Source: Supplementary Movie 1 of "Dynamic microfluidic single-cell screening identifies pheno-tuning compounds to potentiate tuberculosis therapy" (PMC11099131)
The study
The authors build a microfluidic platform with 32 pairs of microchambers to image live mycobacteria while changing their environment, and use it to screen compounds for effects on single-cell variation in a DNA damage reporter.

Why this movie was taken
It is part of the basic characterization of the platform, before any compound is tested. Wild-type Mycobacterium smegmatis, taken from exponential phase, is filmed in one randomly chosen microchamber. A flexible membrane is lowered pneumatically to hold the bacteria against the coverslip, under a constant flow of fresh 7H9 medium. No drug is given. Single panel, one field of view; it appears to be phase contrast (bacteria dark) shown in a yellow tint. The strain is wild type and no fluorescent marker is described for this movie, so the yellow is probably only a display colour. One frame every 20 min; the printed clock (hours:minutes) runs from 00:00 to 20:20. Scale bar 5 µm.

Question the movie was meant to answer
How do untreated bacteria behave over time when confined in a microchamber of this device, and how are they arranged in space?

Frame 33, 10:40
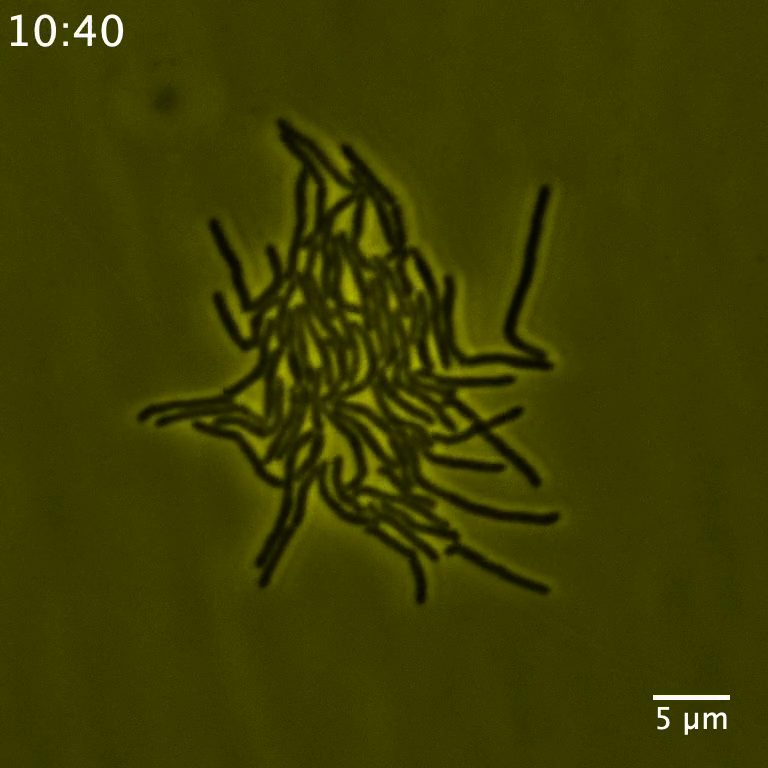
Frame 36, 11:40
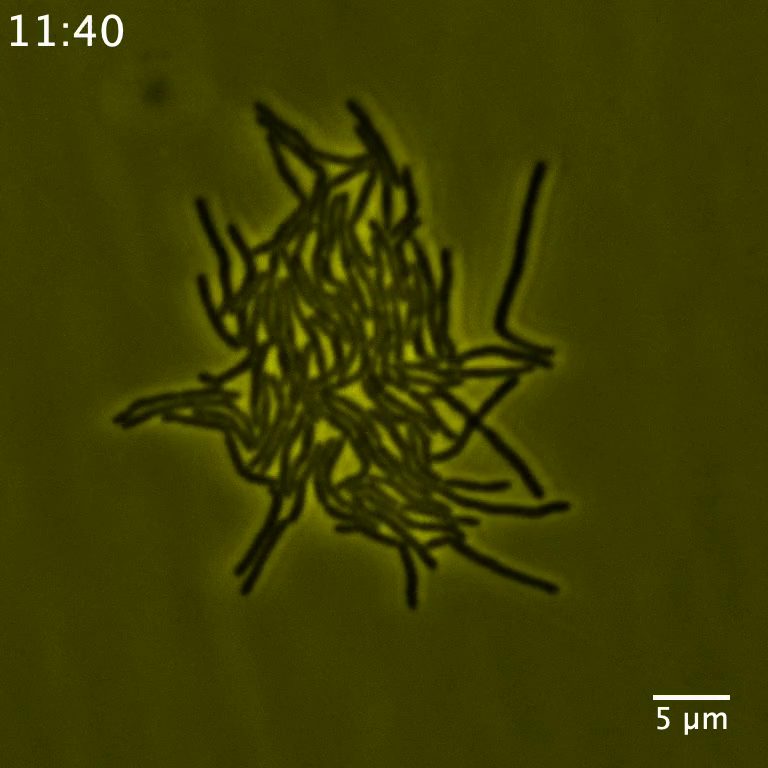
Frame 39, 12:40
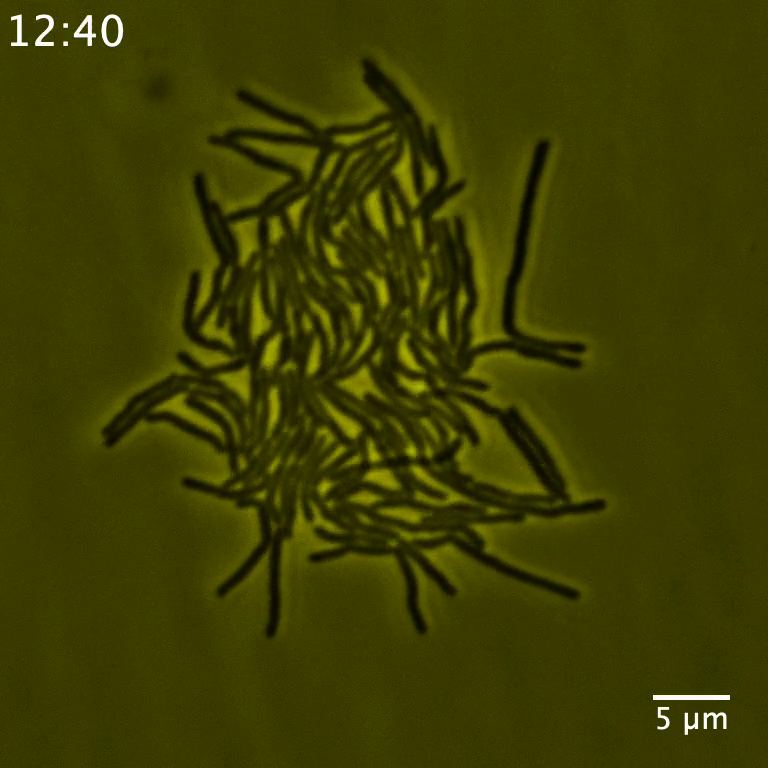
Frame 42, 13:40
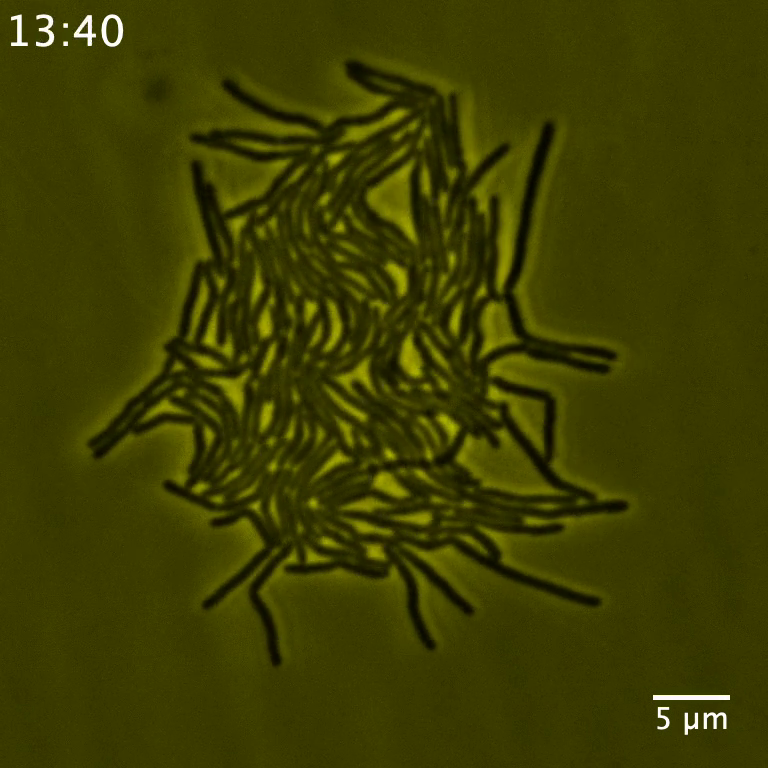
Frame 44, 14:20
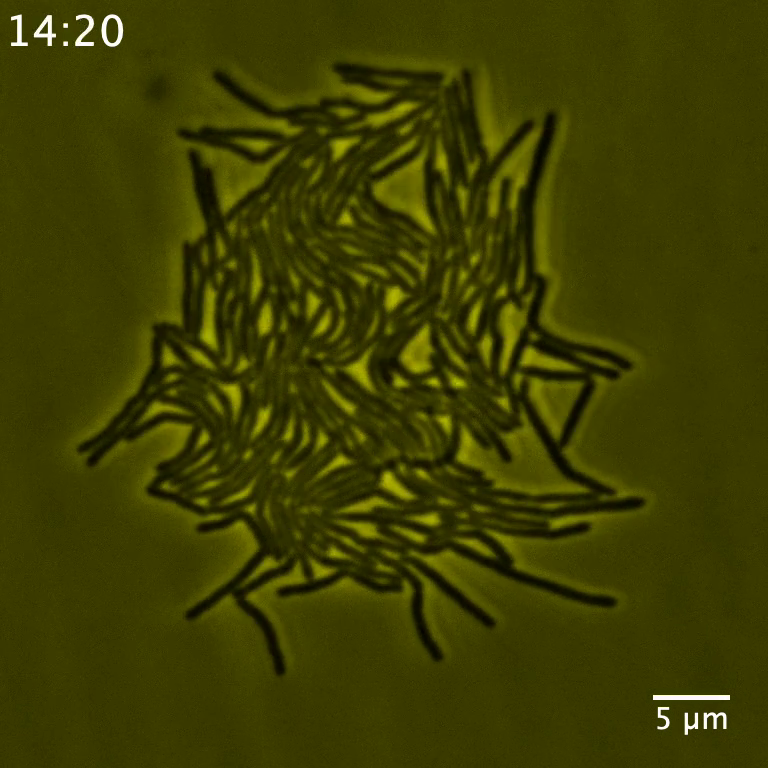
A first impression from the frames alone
Colony-wide jumps with nearly regular spacing of about 2-2.3 h. Seen: in three single 20-min intervals, bundles fan apart, core gaps open and the colony dilates, with core and edge moving together; movement between them is smoother. The jumps start 120 and 140 min apart. The lost frame at 08:00, followed by larger than usual shifts at 08:20, falls about 140 min before the first. Inference: near-periodic timing could mean slow stress loading to a slip threshold (stick-slip of an adherent mycobacterial sheet) or a cyclic device event such as a membrane pressure or flow change. Even a device trigger would be informative, because a sheet that dilates when disturbed was probably holding growth-stored compression. The regularity rests on very few events.

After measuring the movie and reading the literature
Three real colony lurches, cause and rhythm unproven
In one film of an untreated bacterial colony, cells abruptly rearranged in three 20-minute steps; a disturbance from the device is the likeliest cause but was not tested, and a regular rhythm is not supported.

The cause of these lurches could not be tested: there is no pressure, flow or stage log and no parallel chamber. What can be said concerns three intervals in one colony.

The lurches are there, 3 of 3. Followed patch by patch, the later colony normally keeps its local pattern between frames (correlation 0.86-0.94). At 10:20-10:40, 12:20-12:40 and 14:40-15:00 this falls to 0.77, 0.73 and 0.69, with patches moving 10-13 px in scattered directions, at core and edge alike. Field drift of similar size elsewhere leaves the pattern intact. Outward dilation is less general: the hull steps out at the first two but hardly at the third, while the displacement field shows extra spreading at the last two and not at the first.

Could a time point be missing? In motion the lurches look like 40-minute gaps, and dark area also steps as if an interval were lost. Total centre-line length says otherwise: it steps 0.07 across the one known missing slot, but about zero at the first and third lurches; at the second it is ambiguous, 0.027-0.043. An edge chain seemed to grow normally, but the same trace failed across the known gap, so I set it aside. A lost frame is disfavoured, at about 12%.

I favour a disturbance from the device, at about 50%. At one of three lurches a bacterium separate from the colony appears at the corner in the same interval. By eye, cells lie newly across one another after each lurch. The authors name membrane instability and lost focus as reasons for discarding other movies. Against this, no outside object confirms the other two lurches; the background spot shows no distinct step at the first; and in Movie 2 only 1 of 10 panels shows an out-of-focus frame followed by a loosened colony, across a clock gap and a medium switch, while several panels pass their switch smoothly.

The blank frame at 08:00 does not give a fourth event: its flanking change is only slightly larger than the weakest of six 40-minute controls.

The rhythm does not hold. Intervals of 120 and 140 minutes arise by chance about one time in six, and no lurch follows in the last 5 h 20 min, where a 2-h clock predicts two.

Spontaneous stick-slip remains possible, at about 28%. The nearest work opened shows adhesion loading and breaking at single poles in other bacteria and 10-ms snapping of M. smegmatis pairs; neither reports, in the passages read, colony-wide jumps. Supplementary Fig. 1b, which shows this experiment, is sampled every 3 h and cannot show them. Release of stored compression is inference. Pressure logs and simultaneous chambers would decide.

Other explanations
(1) Colony-intrinsic stick-slip, perhaps set off by a V-snap: about 28%. For: growth loads the sheet, slower expansion follows 2 of 3 jumps. Against: corner cell; jumps stop while growth continues. (2) A missing time point under a uniform clock: about 12%, disfavoured but not excluded. For: jump correlation and residual match 40-min gaps (2-gap controls: correlation 0.711-0.839, residual mean 5.8, max 7.0 px); dark-area steps of 0.081, 0.063 and 0.086 match the known missing slot (0.065), and filled-area step 0.073 at 33 equals one interval. Against: skeleton length, whose known-gap control is 0.069-0.076, gives -0.015 to 0.006 at 33 and -0.014 to 0.023 at 46 (SE about 0.02). At 39 it gives 0.027-0.043, which is ambiguous. One edge chain lengthens normally at 32-33 (0.041) and 38-39 (0.034), but this measure FAILED its own control: across frames 23-26, a known 60 min, it grew only 0.008, probably because the kink moved. It carries little weight. (3) Synchronized divisions: about 6%; divisions were not counted; doubling times in Supp. Fig. 1f scatter around 3 h. (4) Drift or focus alone: about 4%; contradicted by non-affine residuals.

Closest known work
Nearest opened: PMC5856753 (passages): in E. coli and P. aeruginosa microcolonies local adhesive force rises then falls on abrupt displacement of a pole, with global stress constant. Same: load then slip. Differs: single poles, other species, no colony-wide jumps in the passages read. PMC4999543 (passages): M. smegmatis daughters separate mechanically in about 10 ms, under varied confinement. Differs: cell pairs. PMC11099131 (source, passages): names membrane-instability movement on this platform but not in this movie. PMC8433163: abstract only. Left as new: only the description of three colony-wide lurches in one movie, cause unknown.

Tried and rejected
Dense optical flow gave no output; block matching was used. The edge-chain length failed its known-gap control and is no longer used to reject missing frames. Template tracking of the spot falls below 0.5 from frame 41 and dark-minimum tracking locked onto cells from 39, so there is no independent reference at 45-46. Rod endpoints were too noisy. The blank frame as a fourth jump was dropped after comparing all six controls. Periodicity: with 32 and 45 fixed, a middle event giving intervals that differ by at most one frame has chance about 2 in 12.

